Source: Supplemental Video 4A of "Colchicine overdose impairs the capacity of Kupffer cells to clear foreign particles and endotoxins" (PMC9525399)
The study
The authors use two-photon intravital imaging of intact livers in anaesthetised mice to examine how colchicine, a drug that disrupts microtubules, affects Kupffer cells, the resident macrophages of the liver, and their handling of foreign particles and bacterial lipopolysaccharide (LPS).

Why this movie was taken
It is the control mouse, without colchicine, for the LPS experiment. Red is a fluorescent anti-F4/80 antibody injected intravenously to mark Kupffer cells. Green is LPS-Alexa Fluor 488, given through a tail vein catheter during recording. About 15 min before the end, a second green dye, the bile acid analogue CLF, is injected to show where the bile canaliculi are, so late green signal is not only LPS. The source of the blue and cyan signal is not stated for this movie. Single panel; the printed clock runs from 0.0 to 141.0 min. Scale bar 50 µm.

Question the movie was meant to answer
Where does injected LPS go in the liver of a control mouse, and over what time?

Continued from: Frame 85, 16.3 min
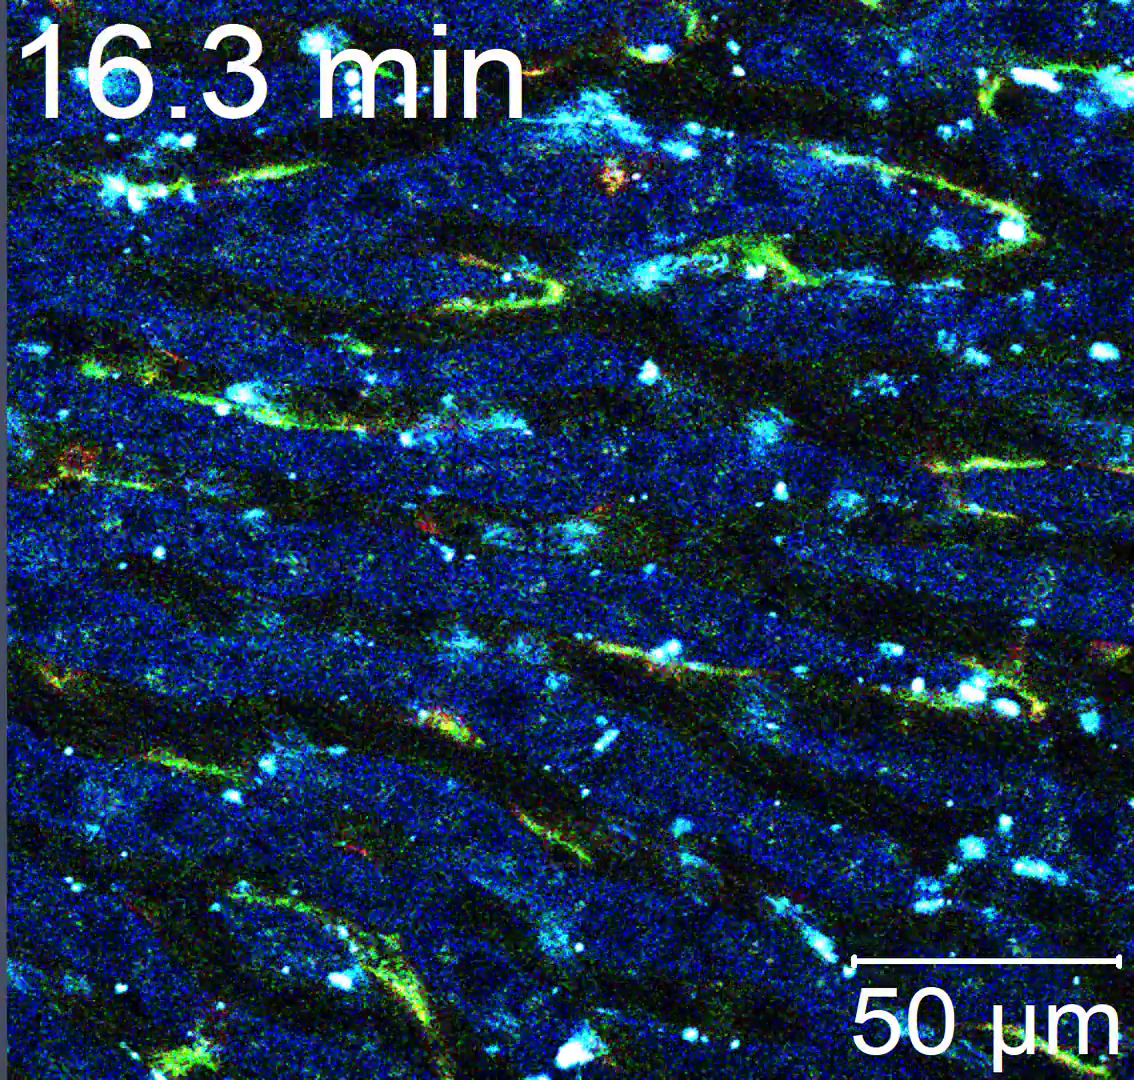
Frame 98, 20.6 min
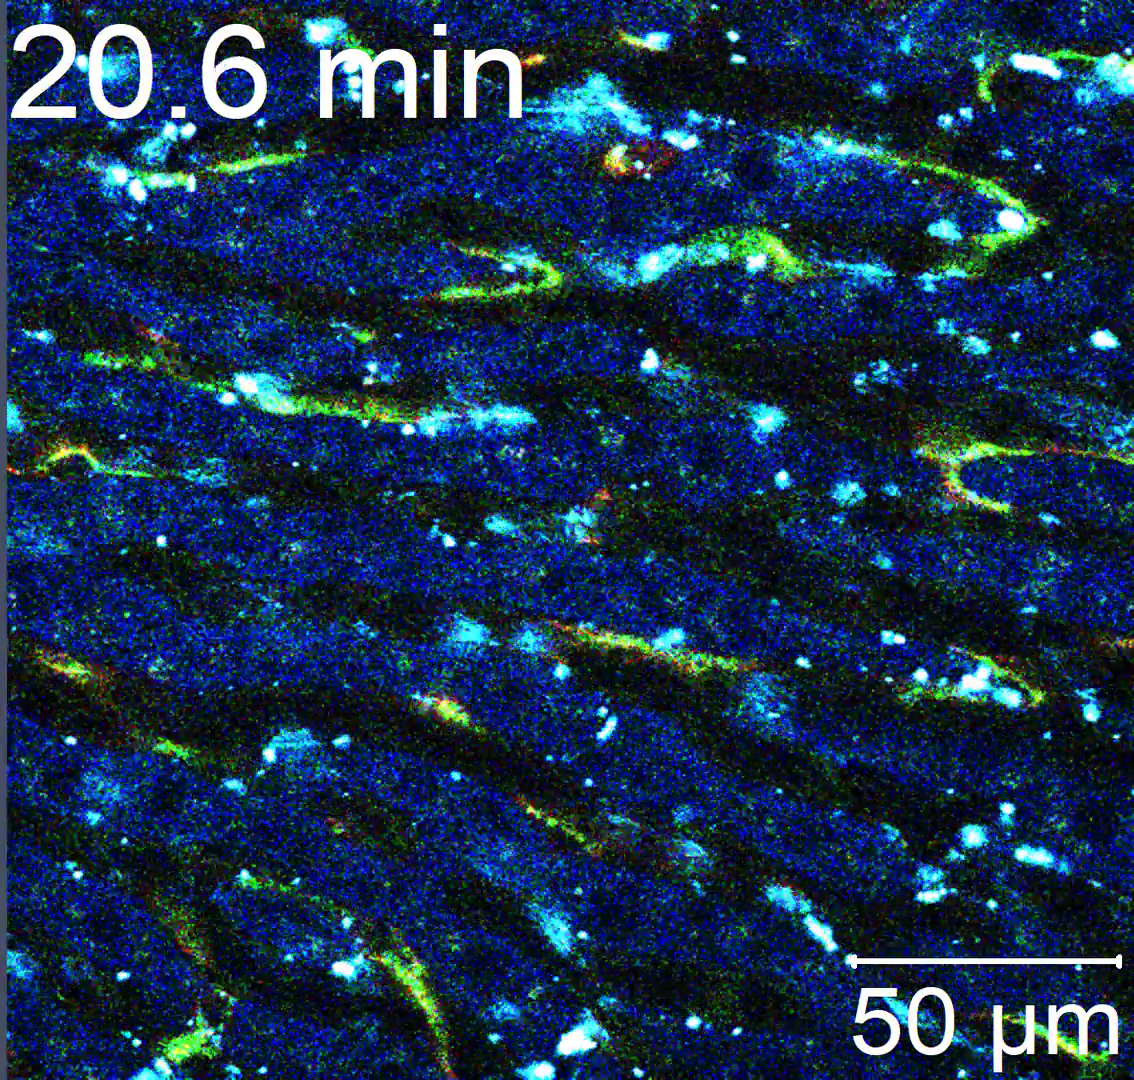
Kupffer cells still hold their captured LPS, with no clear further gain on the established profiles, so the plateau continues. What changes is the shape and extent of a few cells. The compact F4/80-rich spot in the upper hepatocyte plate widens stepwise from about 17-18 min into a ring-like profile roughly 13 µm across, with LPS along one side and mostly F4/80 on the other. It therefore does carry LPS, which weakens my idea that this cell captures little; the earlier slice may have shown only its LPS-poor part.

Two other cells change similarly: one, near the opposite edge, joins two wall-lining strands into a curved bridge, and an F4/80-rich patch resolves into an LPS-positive arch. Kupffer cells can reshape over minutes, but nearby deposits also change and some F4/80 patches fade, so slow focal drift may account for much of this.

Lumens keep faint speckle. Hepatocytes show no clear LPS gain, and no canaliculi are distinguishable.

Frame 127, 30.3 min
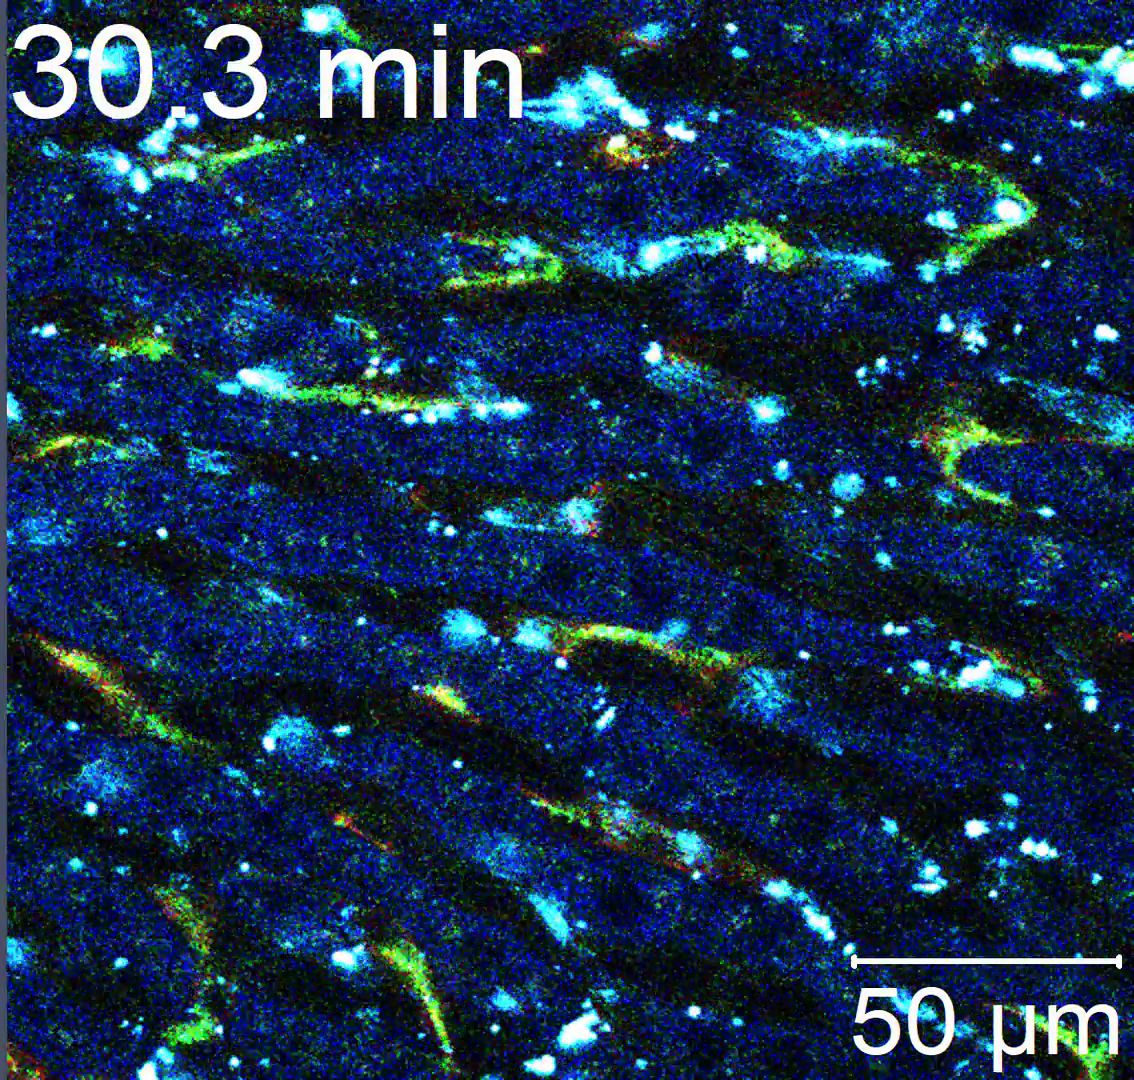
Kupffer cells remain the main visible LPS store, holding their captured label through 30.3 min with no consistent further gain. The lumens have kept dimming and level off at about 25 min with a little over half of their peak gain, so plasma LPS falls while Kupffer cell label holds; release back into the blood is not evident. Part of the remaining haze could be label on the thin endothelium rather than in plasma. Surface-bound and endosomal LPS would still look alike here.

Individual Kupffer cells change outline without leaving their sinusoids. Near the left edge, two LPS-positive segments on opposite sides of a sinusoid are linked by a faint F4/80-positive bridge at about 23-24 min and become one nearly continuous strand by 26-28.6 min. A thin F4/80-rich streak with little LPS also appears lower in the field by about 22.3 min and persists. Process extension is possible, but neighbouring deposits change too, so focal drift probably contributes. The ring-like cell noted at 20.6 min keeps its open outline and becomes somewhat larger, so that shape has lasted about ten minutes.

Hepatocytes still show no sustained LPS gain and no canalicular network is distinguishable, leaving transfer to bile undetected about half an hour into the recording.

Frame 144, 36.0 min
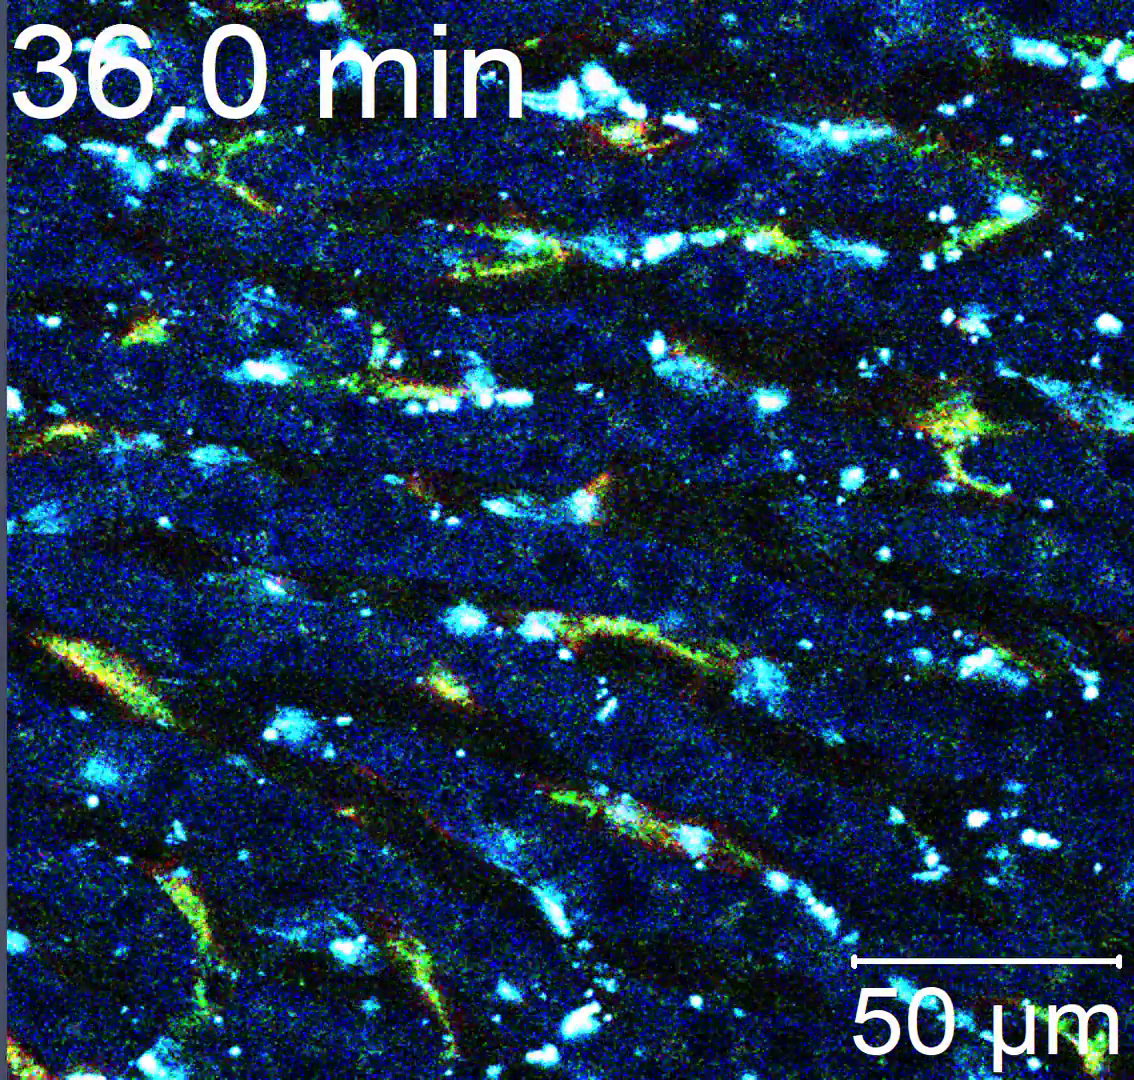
Kupffer cells keep their captured LPS through 36.0 min. None shows a convincing further gain, and the lumens remain faintly speckled at a steady level, so the plateau continues without visible release.

What changes is the outline of several LPS-positive cells. The nearly continuous strand by the left edge becomes shorter and broader from about 32-33 min, now a spindle roughly 30 µm long with F4/80 and LPS overlapping. In the upper left, a cell shows a second, F4/80-rich branch that gives it a fork. This branch was already distinct at about 28 min, faded near 30-31 min and is clear again from about 32.6 min, so it comes and goes in one place rather than growing out. A cell near the opposite edge loses much of one arm and looks fuller at its body. Actin-driven extension and retraction could do this within minutes while the cells stay anchored in their sinusoids. Yet several deposits brighten or sharpen over the same interval, so slow focal drift could produce much of it, and the earlier joined strand need not have been a lasting extension.

Hepatocytes show no clear LPS gain and no canalicular network is distinguishable, so LPS in bile remains undetected.

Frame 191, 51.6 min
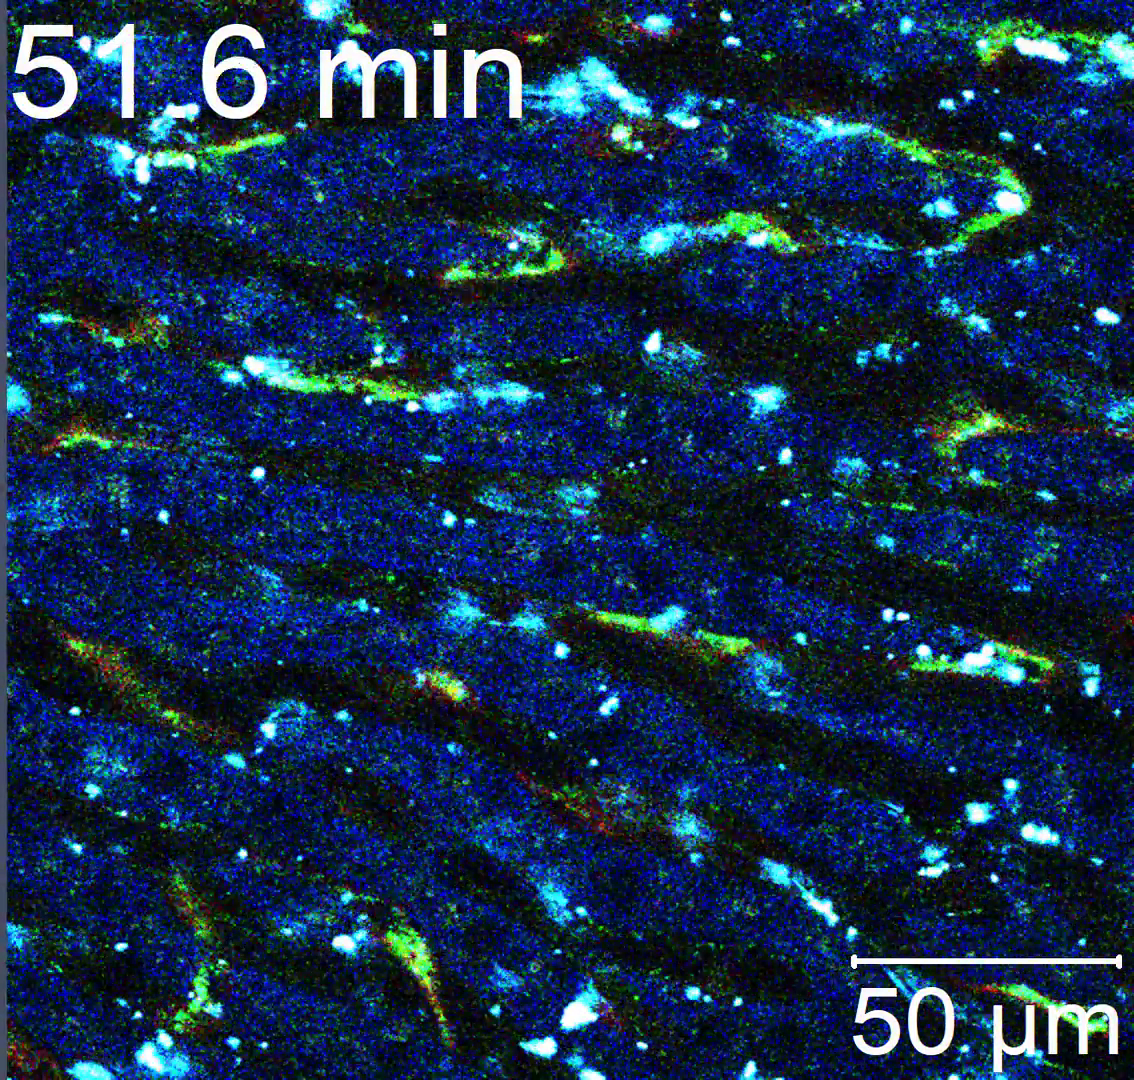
Kupffer cells remain the main LPS store at 51.6 min, but the label no longer behaves alike on every cell. The wall-lining cell curving around the upper right hepatocytes becomes a more continuous LPS-rich arc, and another toward the lower right brightens from about 38.6 min. Meanwhile the left-edge spindle fades into sparse F4/80 and LPS after about 46 min, and a cell lower in the field gradually loses much of its LPS signal. Because losses often affect both labels and nearby deposits also change, cells leaving the optical section explain this better than selective LPS release.

The fork in the upper left switches to a single strand between 38.0 and 38.6 min as the deposits beside it change, so a new optical section explains it. The hook-shaped cell near the right edge has a patchier lower arm from about 49 min, but the arm's LPS-bright tip stays in place, which again favours refocusing over retraction.

A second pattern of LPS label is emerging. From about 43 min, small LPS-positive beads and dashes with little F4/80 multiply along the sinusoid walls, from about ten in the field at 35 min to about 35 by 52 min. They could be endocytic vesicles in sinusoidal endothelium, or fine Kupffer processes. Hepatocytes show no clear gain, and canaliculi remain undetected.

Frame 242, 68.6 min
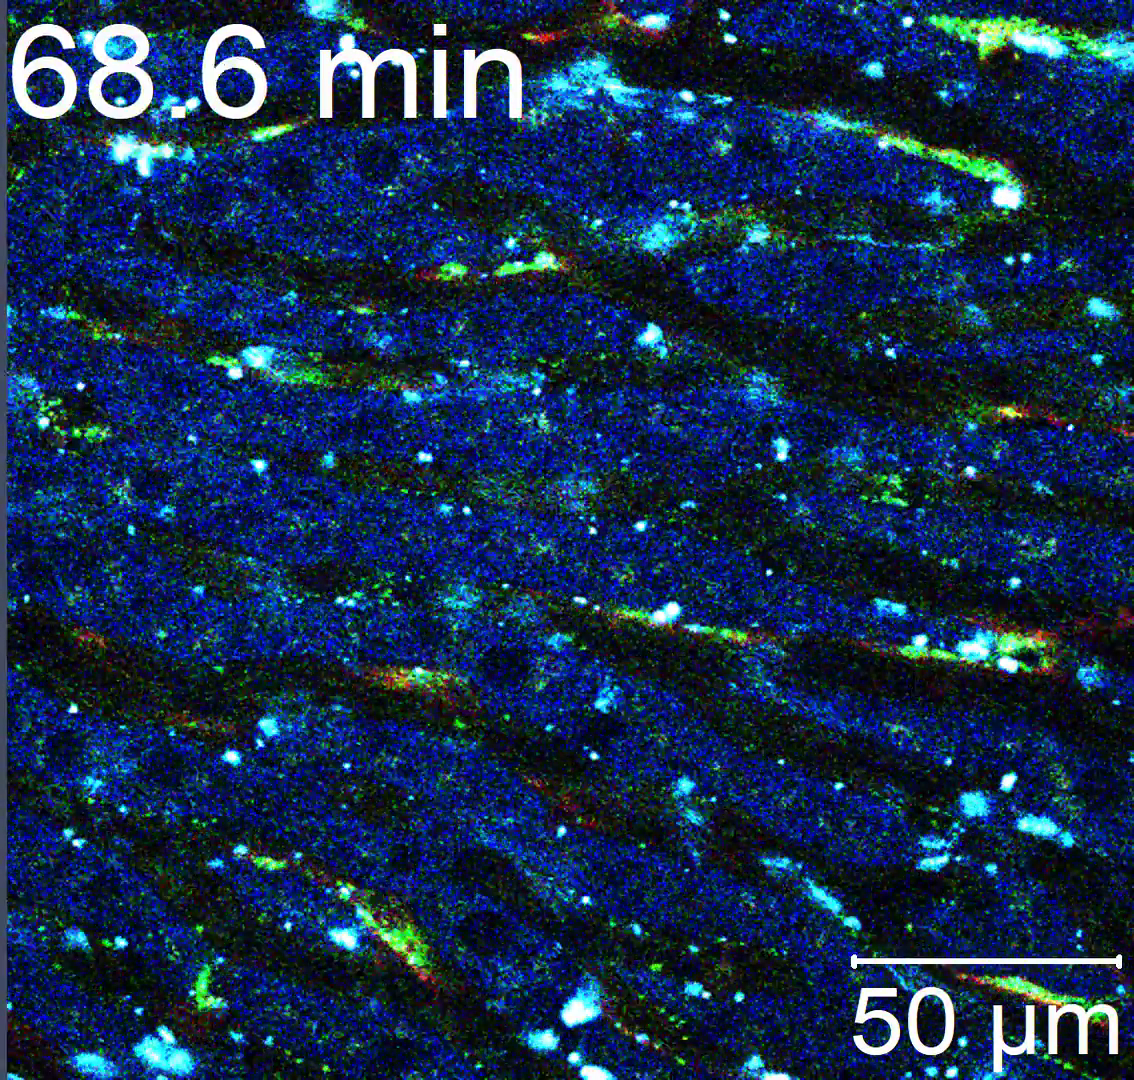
Kupffer cells still hold most of the visible LPS, with no consistent further gain, while the lumens keep only faint speckle. Most profiles change little until 65.6 min. By 68.6 min the curved cell around the upper right hepatocytes has lost its lower limb, and its neighbour has lost most of both labels. Deposits dim together with them, so this is a new optical section rather than release. The hook-shaped Kupffer cell near the right edge weakens more gradually: its lower arm is strong at some time points and faint at others between about 53 and 67 min, returning at 64.6 min, while its tip stays in place for most of this time. That pattern fits an arm lying at the edge of the optical section better than one extension and retraction.

The clearest real trend is LPS outside obvious F4/80-positive cells. Beads along the sinusoid walls rise from about 35 to about 50 in the field, and small clusters of puncta lie along sinusoids at 68.6 min. Their individual brightness is about the same as before, so more become visible rather than each growing brighter. This strengthens the case for slow uptake into vesicles of sinusoidal endothelium, whose endocytic capacity through scavenger receptors is very high (PMC7396565), although fine Kupffer processes with weak F4/80 remain possible. Hepatocytes show no clear gain, and no canalicular network is distinguishable.

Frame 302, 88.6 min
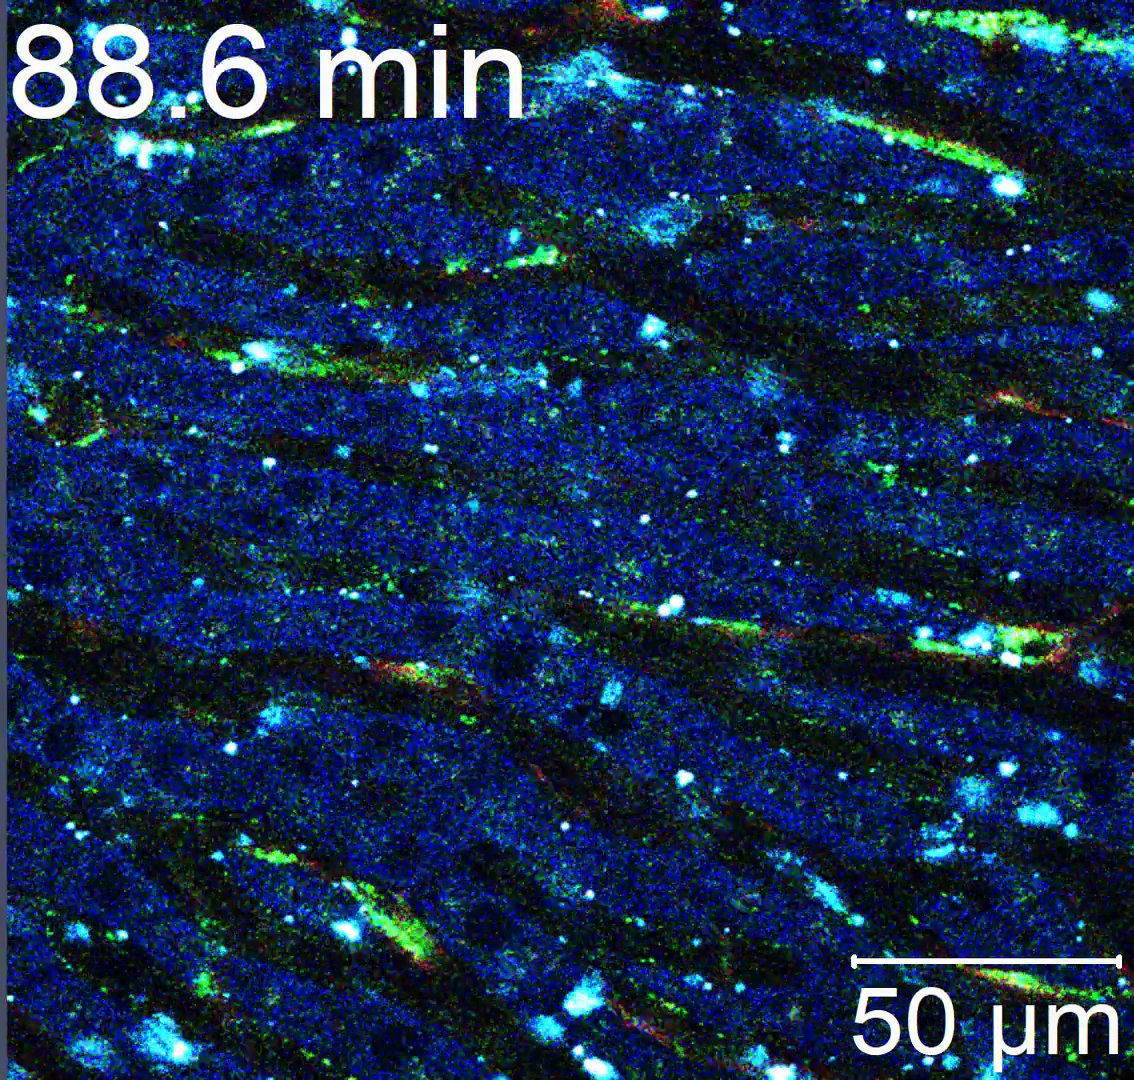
Kupffer cells are still holding their captured LPS 88.6 min in, with no consistent gain. Lumens keep only faint speckle, so release into blood is not evident.

LPS label along the sinusoid walls keeps spreading. F4/80-poor beads rise from about 50 in the field at 68 min to about 70 near 90 min, while the optical section is fairly steady, so a change of focus is an unlikely explanation. The right-hand cluster and mid-field beads still lack clear F4/80 and remain endothelial candidates. The punctate cluster by the left edge, however, gains F4/80 nearby from about 75-79 min and looks partly ring-like by 88.6 min, so it probably belongs to a Kupffer cell, weakening my endothelial reading there.

In the Kupffer cell near the right edge, a small dark opening already present at 68.6 min widens. By about 75-79 min an LPS-rich rim, with F4/80 toward the tip, encloses a dark centre roughly 6 µm long and 3 µm wide that is still open at 88.6 min. It could be a nucleus or large vacuole excluding label, or a gap between looping processes. A small focal shift could also have exposed it. The hook-shaped cell lower left persists until 85.3 min and then fades, probably leaving the section. Hepatocytes and canaliculi show no clear LPS gain.

